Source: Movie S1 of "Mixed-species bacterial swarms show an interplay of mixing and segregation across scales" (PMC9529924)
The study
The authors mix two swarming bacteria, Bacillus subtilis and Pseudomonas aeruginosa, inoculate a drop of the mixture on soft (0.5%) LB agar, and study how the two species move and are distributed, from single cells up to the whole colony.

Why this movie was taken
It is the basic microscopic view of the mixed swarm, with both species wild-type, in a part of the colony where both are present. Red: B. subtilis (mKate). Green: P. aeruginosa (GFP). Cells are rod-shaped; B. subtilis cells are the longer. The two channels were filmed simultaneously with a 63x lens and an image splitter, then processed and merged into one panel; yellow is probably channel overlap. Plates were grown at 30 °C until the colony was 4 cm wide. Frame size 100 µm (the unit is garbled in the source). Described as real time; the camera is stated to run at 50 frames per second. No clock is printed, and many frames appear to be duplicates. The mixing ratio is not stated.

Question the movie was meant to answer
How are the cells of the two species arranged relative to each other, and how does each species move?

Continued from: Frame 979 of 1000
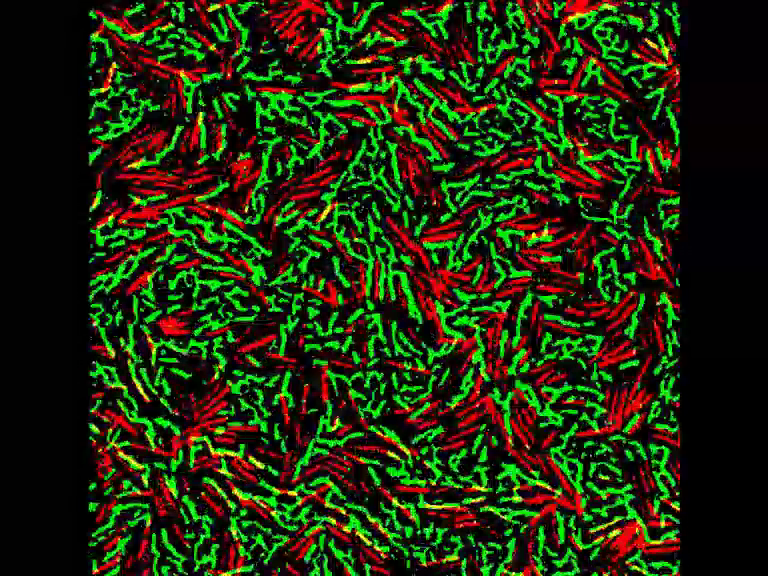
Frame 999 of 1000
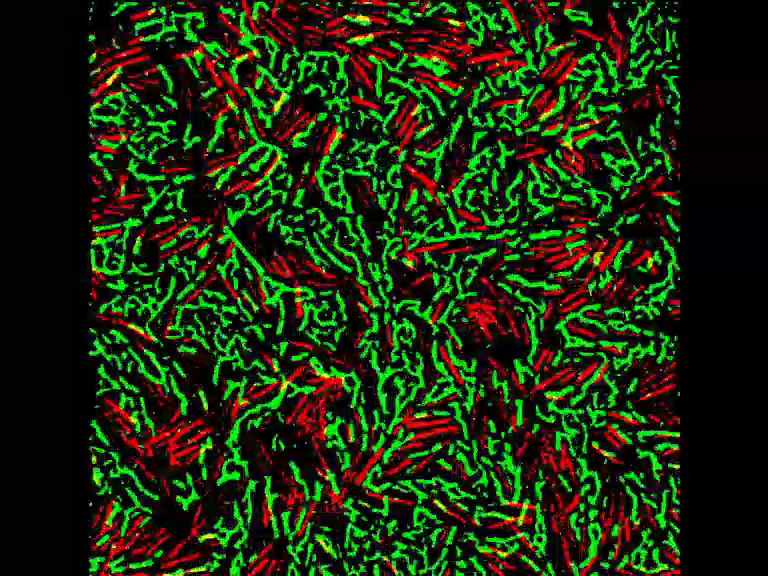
The swarm ends as it began, sorting and remixing through collective flow. In the last 0.4 seconds, B. subtilis converge from several angles into a star, and its dense core shifts about 8 µm in the first 0.2 seconds. The star then splits into a compact raft and a splayed fan, leaving a looser cluster beside a cell-poor gap. Converging streams probably pack the rods while carrying them, though tilting in depth could also contribute.

The broad two-species whirl loses its nested arcs within roughly 0.2 seconds, so it too was transient. Near the centre, however, a P. aeruginosa-rich stretch keeps broadly aligned files for most of the interval as neighbouring rafts turn over. Alignment can therefore sometimes last as long as local composition, although on average P. aeruginosa patches outlive their alignment.

Overall, B. subtilis tend to move in like-species rafts amid P. aeruginosa that are often less ordered, yet both frequently share flow. B. subtilis signal dims again at the end without showing cell loss. To the end, B. subtilis groups are displaced about three times as fast as P. aeruginosa groups.

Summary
Two swarming species share a thin fluid film in which rods align with, push and drag their neighbours. Over about 20 seconds (nominal, since frames may be duplicated), the swarm sorted and remixed them continually, much too fast for growth. Longer B. subtilis gathered into parallel rafts, fans and stars, while P. aeruginosa filled patches between them, often disordered but sometimes aligned along the same arcs. Many rafts were remodelled within 0.2–0.4 seconds. The main exception was one spot where B. subtilis fans stayed in place three times, at about 2.6–4.4, 8.6–10.7 and 14.8–15.9 seconds, while the swarm flowed past. At 13–15 seconds the species separated on a larger scale, most strongly near 14.5 seconds, and a P. aeruginosa-rich area grew to 30–40 µm wide before rafts crossed it by 15.5 seconds. A large raft travelled 15–20 µm at 16.1–16.5 seconds, then merged with neighbours. A weak clockwise whirl of both species appeared near 19.6 seconds and lost its arcs within about 0.2 seconds. Neither species visibly took over. P. aeruginosa coverage fell smoothly by about a sixth, mostly in the first half, which could be bleaching or slow exchange; flickers in B. subtilis signal were field-wide and not biological.

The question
The movie answers arrangement clearly and movement partly. The species intermix across the field but are locally sorted: B. subtilis in like-species rafts, P. aeruginosa in patches and files between them (frames 1, 389, 805). Occasional larger separations are temporary (745, undone by 773). Where both are present, their local orientations agree within 30° in about 80% of places, against about a third by chance. B. subtilis is the more ordered and moves farther as groups: about 25–40 µm/s, against 10–13 µm/s for P. aeruginosa (nominal), two to three times as fast in every part of the movie. Their directions are correlated, and whirls can turn both clockwise (217, 979), so they share flow without moving equally. Single-cell speeds and active swimming versus passive transport remain unresolved. In other work, swarm cells released into liquid ran at about 31 µm/s for B. subtilis (a surfactin mutant) and 42 µm/s for P. aeruginosa [PMC7298715], so slower group motion here probably reflects weaker coordination, not weaker swimming.

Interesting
1. B. subtilis fans returned to within about 3 µm of one spot three times, held for one to two seconds and dispersed, while ordinary foci elsewhere kept their place only as rods passed through (127–217, 429–531, 745–795). A feature of the agar or film probably captures rods. I am confident of the recurrence, not of the cause. Imaging the bare agar, and volumetric imaging with tracer beads, would test it.

2. P. aeruginosa aligns with B. subtilis in arcs and interleaved files, yet stays disordered against a dense raft (979, 805). Local shear may matter more than contact. I am confident of the average alignment, but the mechanism is a guess. Flow measurements, and mixing each species with a non-motile partner, would test it.

3. Local composition outlasts alignment, most clearly for P. aeruginosa: after 0.2 seconds its local density keeps about 0.4 of its correlation and its orientation about 0.2, and some patches stay for one to two seconds (745–805). For B. subtilis the gap is smaller. Neighbours may be transported together before mixing, setting how long they can exchange secreted products. I am fairly confident of the order at a scale of a few micrometres. Repeating this while moving with the flow, and varying B. subtilis length and mixing ratio, would show what sets it.

